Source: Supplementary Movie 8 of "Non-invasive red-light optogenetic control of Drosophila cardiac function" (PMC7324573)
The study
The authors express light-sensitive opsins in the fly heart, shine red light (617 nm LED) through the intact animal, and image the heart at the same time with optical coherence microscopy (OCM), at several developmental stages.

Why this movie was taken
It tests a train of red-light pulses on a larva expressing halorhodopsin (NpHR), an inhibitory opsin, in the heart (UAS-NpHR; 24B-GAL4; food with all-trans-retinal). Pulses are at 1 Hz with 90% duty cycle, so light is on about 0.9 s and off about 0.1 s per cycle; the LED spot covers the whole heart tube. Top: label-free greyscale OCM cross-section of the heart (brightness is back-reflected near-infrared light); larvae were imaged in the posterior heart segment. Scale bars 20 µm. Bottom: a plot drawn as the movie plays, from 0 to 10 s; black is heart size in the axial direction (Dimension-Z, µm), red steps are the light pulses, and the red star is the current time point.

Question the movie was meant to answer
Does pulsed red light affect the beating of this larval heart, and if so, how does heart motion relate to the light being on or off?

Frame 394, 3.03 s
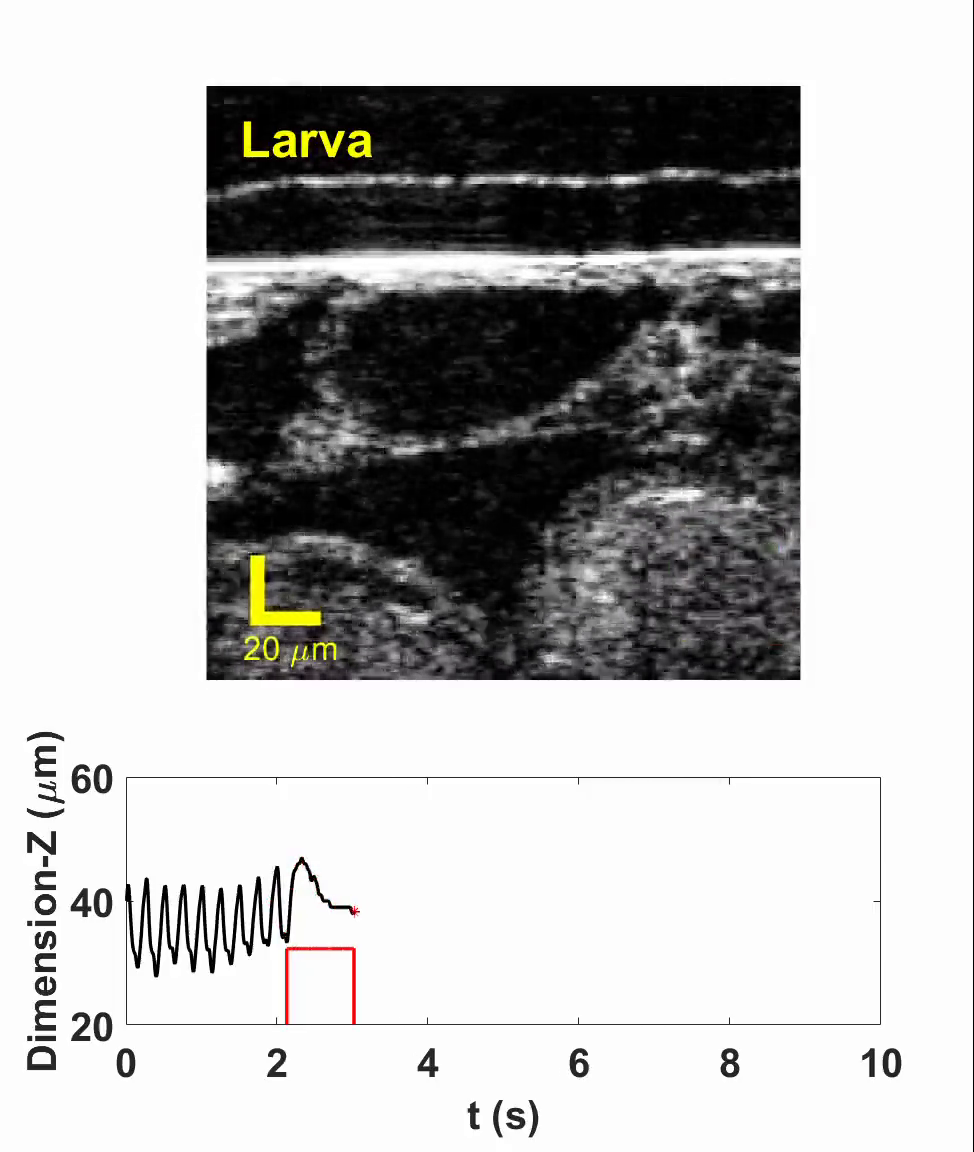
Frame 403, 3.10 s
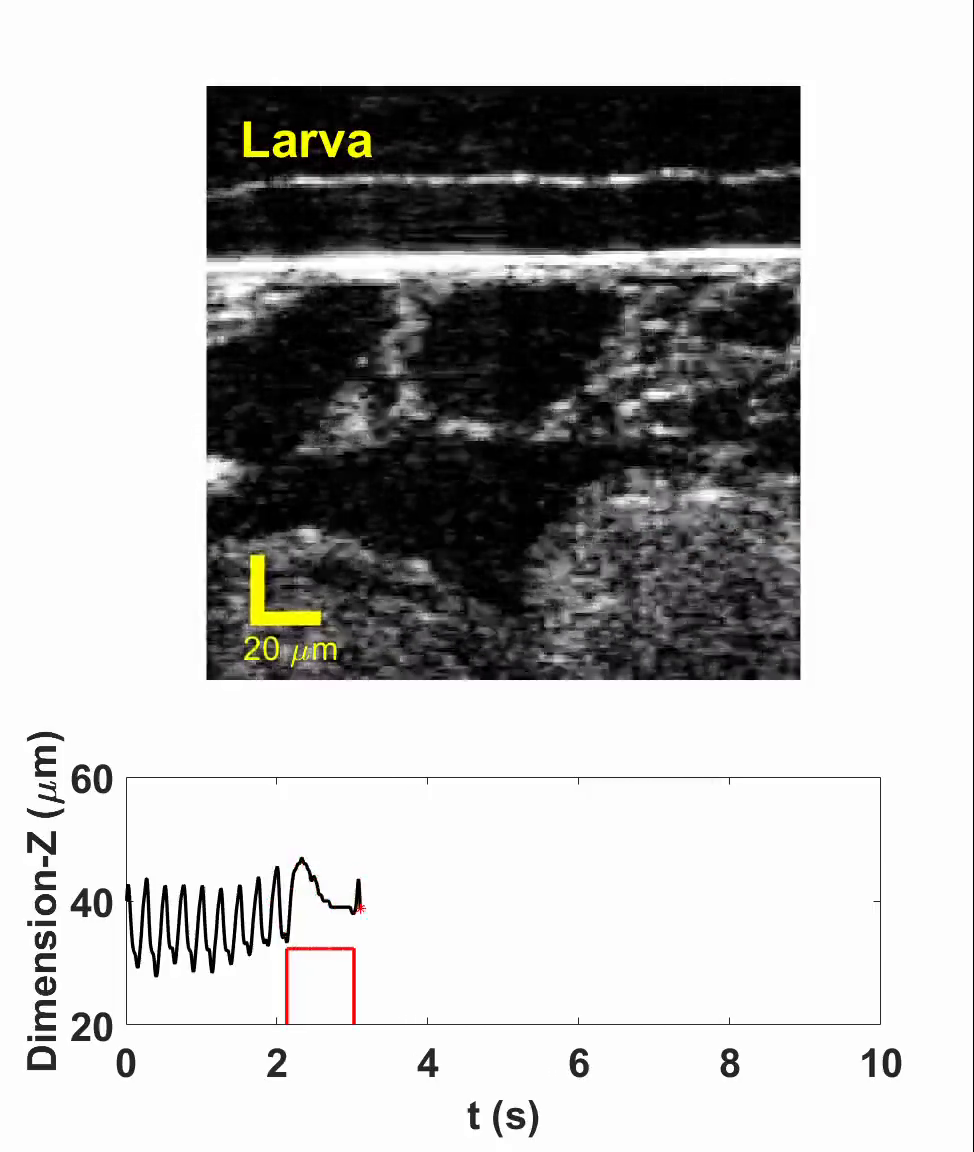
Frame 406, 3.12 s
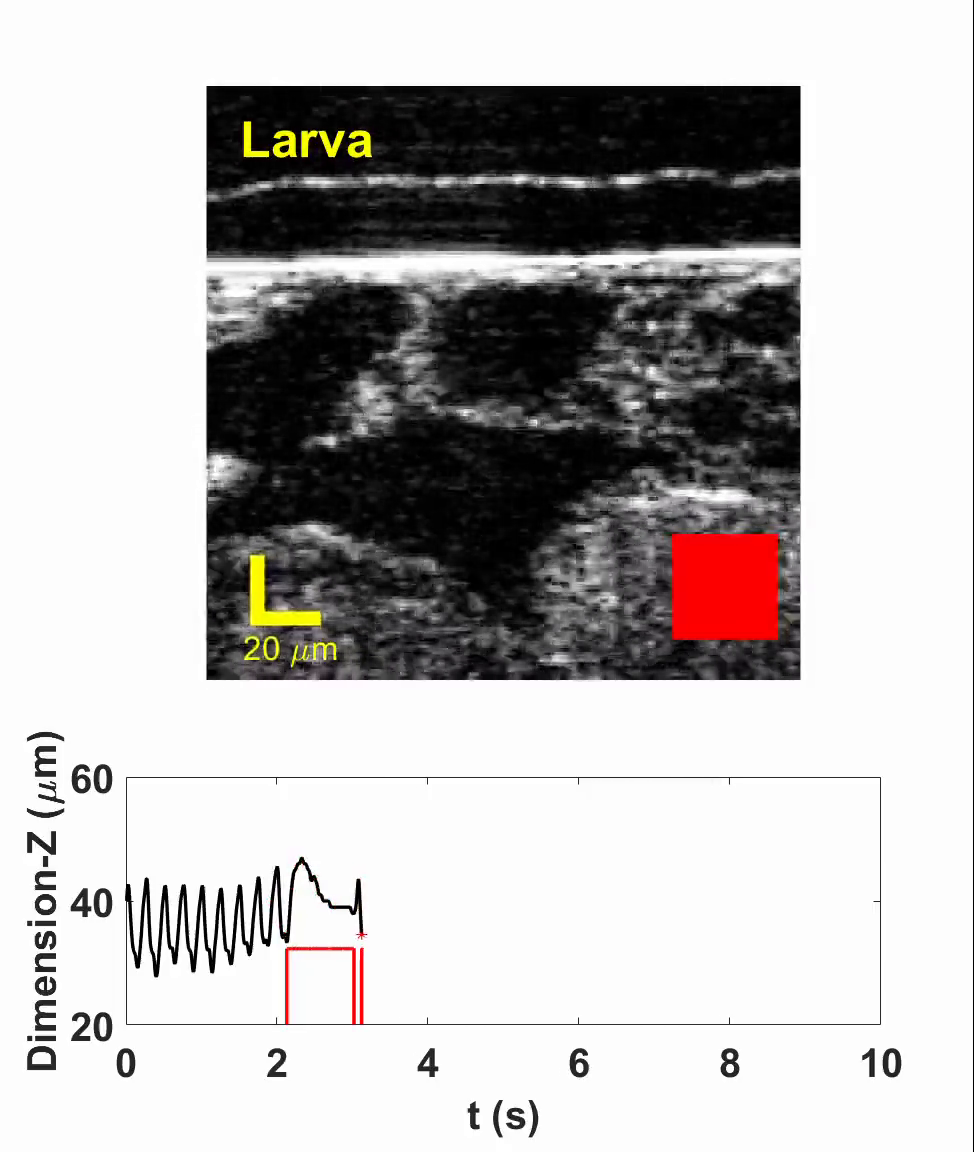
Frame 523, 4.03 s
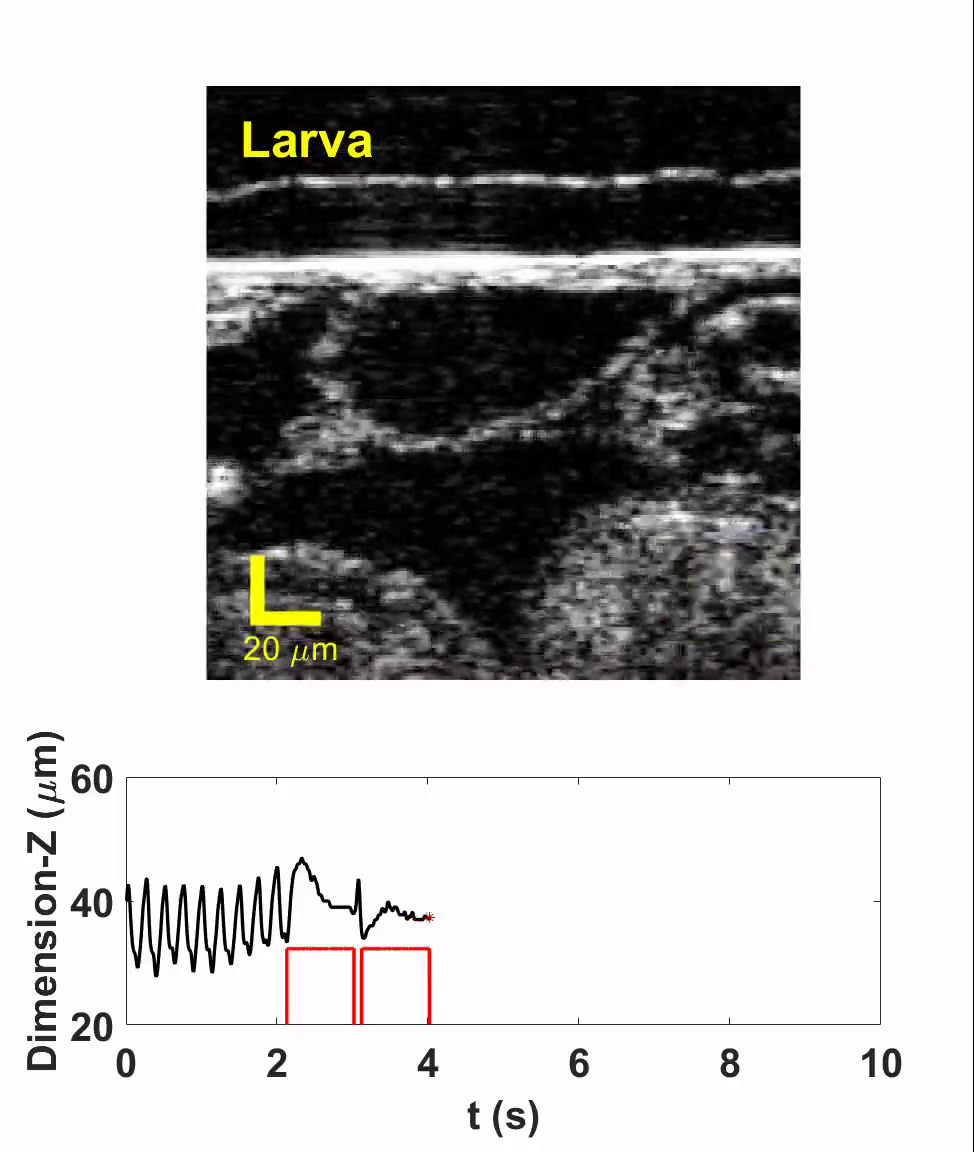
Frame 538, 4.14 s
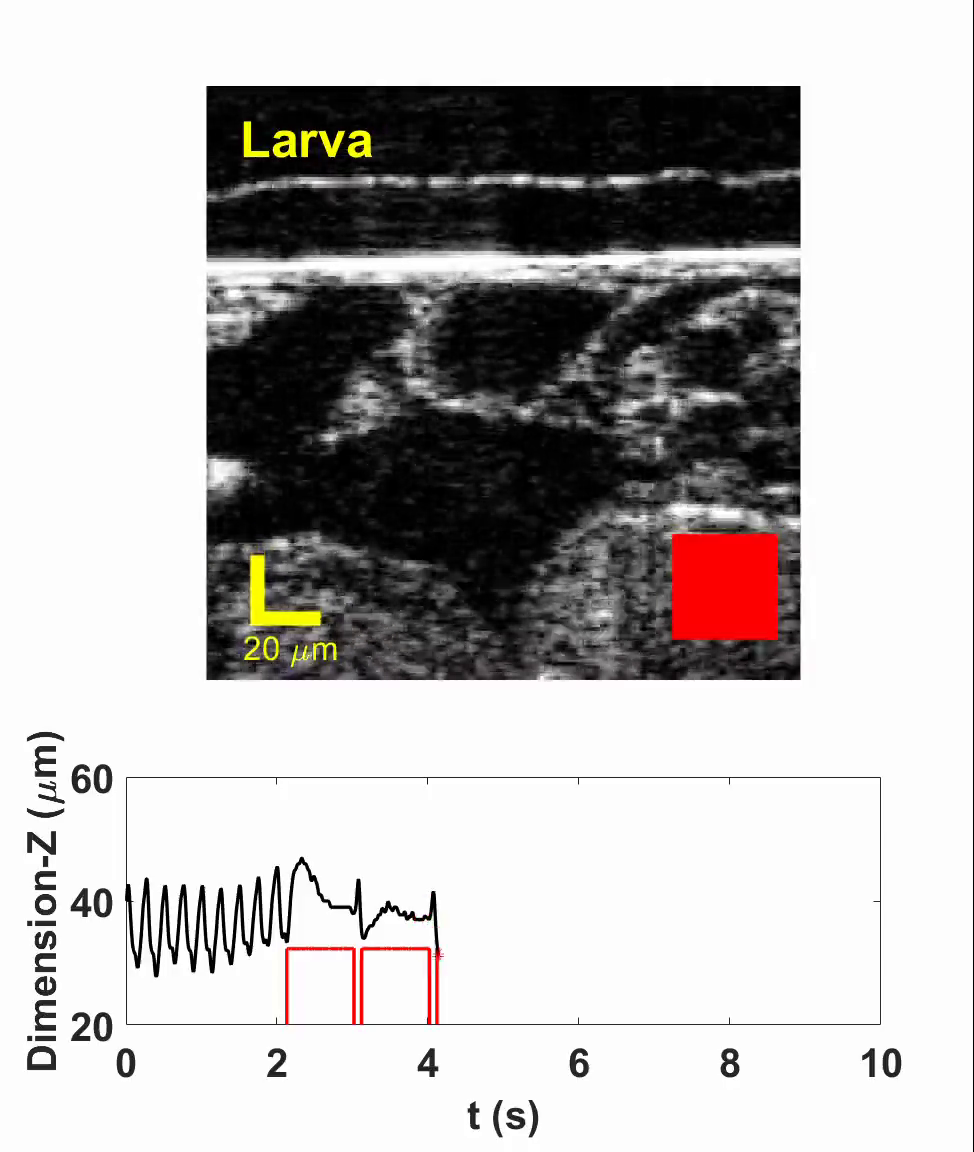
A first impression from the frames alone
Every release from light triggers one full contraction at a nearly fixed short delay. Seen: after each of the five pulses the side walls draw inward, and axial size peaks about 0.04-0.06 s after light-off (near 3.08, 4.07, 5.06, 6.07 and 7.04 s). The free-running interval is about 0.25 s, so this delay is short and consistent. The inhibitory opsin thus works as an off-triggered pacer and sets one beat per gap. Established: hyperpolarization can remove calcium-channel inactivation or recruit Ih, and a chloride pump can load chloride. Inference: this is post-inhibitory rebound that resets the pacemaker. The main rival is a hidden rhythm, because the 1 s train period is close to four resting intervals.

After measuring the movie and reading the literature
Fly heart beats once when inhibiting light stops
In the movies where timing could be read, the fly heart contracted about a tenth of a second after each switch-off of the inhibiting red light; the authors already describe and designed this single beat, only one of three pulsed animals shows that the switch-off sets its timing, and a true 'rebound' was not tested.

What would decide the mechanism cannot be done here: no voltage or calcium recording, no jittered pulse length, and no pulse train in larvae without opsin or retinal. The test I could run, whether the beat follows light-off rather than an ongoing rhythm, supported the claim in one of three pulse-train movies.

The event itself is solid. In 16 of 16 releases, across four movies, the heart contracts after the light goes off. In this larva the lumen starts narrowing 9-33 ms after light-off and is narrowest at 93-116 ms, close to a resting beat in depth. The axial peak that the first reader timed is an early bulge, not the contraction. 'One contraction' describes only the four gaps; the last release starts a run of beats.

Timing is less certain. The larva's resting interval is a quarter of the train period, so a hidden rhythm could give as small a spread (P = 0.076). The early pupa, with about three intervals per second, is uninformative (P = 0.51 and 0.46). The late pupa beats irregularly, yet its five delays are 89-103 ms in the plotted trace and 116-139 ms in my pixel signal; hidden rhythms resampled from its own intervals matched in 0 of 20,000 runs. But that baseline has four or five intervals, and a strict 0.25 or 0.50 s clock would also fit. A larva held for 10 s contracts by the next 61-ms sample. Fig. 1e speaks partly against the claim: its axial trace rises before light-off, so either synchronisation or timing differs there.

The simplest account is an oscillator let go from inhibition, which needs no rebound current. Faster beating after the train appears in the larva and early pupa, not clearly in the late pupa, and Fig. 5 already reports overshoot after 5 s or more of arrest. Rebound through Ih or calcium channels and ion loading are untested.

The source reports the main fact: duty cycle was tuned to allow one contraction between pulses, 100 ms of dark did so in the larva, and beating restarts immediately after arrest. It plots this in Figs 1e and 4d. The nearest other paper, PMC6789470, used the same pump line and driver and saw larval hearts resume on light removal. What is left is a latency measurement and a limited phase test, from one animal per stage. The finding is real but mostly the designed effect.

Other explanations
(a) Hidden rhythm that continues through the light, or commensurability: about 15%. For: larva and early pupa fit it; Fig. 1e shows an axial rise before light-off. Against: late pupa; larval width minima fall at extrapolated phase 0.19-0.30, not 0, i.e. about 50-75 ms late, although period drift over 20 cycles weakens this.
(b) True post-inhibitory rebound (Ih, calcium-channel recovery from inactivation): about 12%. For: faster beating just after the train in larva (axial intervals 0.17-0.20 s, then up to 0.23, against 0.25) and early pupa (0.19-0.215, then 0.24-0.25, against 0.335). Against: no such speeding is clear in the late pupa (0.23-0.72 before, 0.20-0.42 after by pixels); an oscillator beats anyway once released; after release the latency is no shorter than the natural peak-to-trough time in the early pupa (off-to-trough 0.20-0.22 s against 0.133); no voltage recorded.
(c) Chloride or potassium redistribution: about 5%. Post-light potassium surge with halorhodopsin is known in mouse cortex slices after 90 s of light (PMC10400552). Untested here.
(d) Light, heat, imaging or synchronisation artefact: about 3%. Walls move in raw pixels and no-opsin flies are little affected by continuous light (Fig. 4b), but there is no pulse-train control with this protocol, and Fig. 1e leaves the absolute delay in some doubt.

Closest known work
PMC7324573 (source, opened): one beat per dark gap, called inhibitory pacing. Left over: the latency numbers and the phase test.
PMC6789470 (opened in passages): nearest other paper. eNpHR stock 41752 with 24B-GAL4, larval heart; beats cease in light and 'begin beating again upon removal of the light'; intracellular recordings show little hyperpolarisation in some preparations and sustained hyperpolarisation in others, so even the 'clamp' is not certain. Differs: 10 s pulses, no pulse-train pacing seen in those passages.
PMC6029800 (opened in passages): discusses post-inhibitory rebound after halorhodopsin in larval motor neurons, citing contraction after light-off by Inada et al. (PMC3247229, seen only as a search result). Differs: not heart.
PMC10400552 (opened in passages): potassium surge after halorhodopsin; mouse cortex slices.
PMC10435232 (opened in passages): zebrafish heart resumes 0.28-1.35 s after a 100 ms flash; channelrhodopsins.

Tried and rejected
Phase test in larva: inconclusive (P = 0.076). Early pupa: uninformative by trace and pixels (P = 0.51, 0.46); its pre-train interval is 0.335 s, not the stated 2.7 Hz, so 1 s is about 3 cycles. Movies 11 and 13: frame rate too low. First axis scaling of plotted traces was wrong, corrected; a check took the second beat for the fifth release in larva and late pupa, corrected in a check. My earlier report counted repeats confusingly, including the main movie; now counted over other movies only. Trace and pixel latencies in the late pupa differ by about 30 ms because they follow different signals. Eight literature searches showed no rebound pacing of a fly heart; weak evidence of absence.

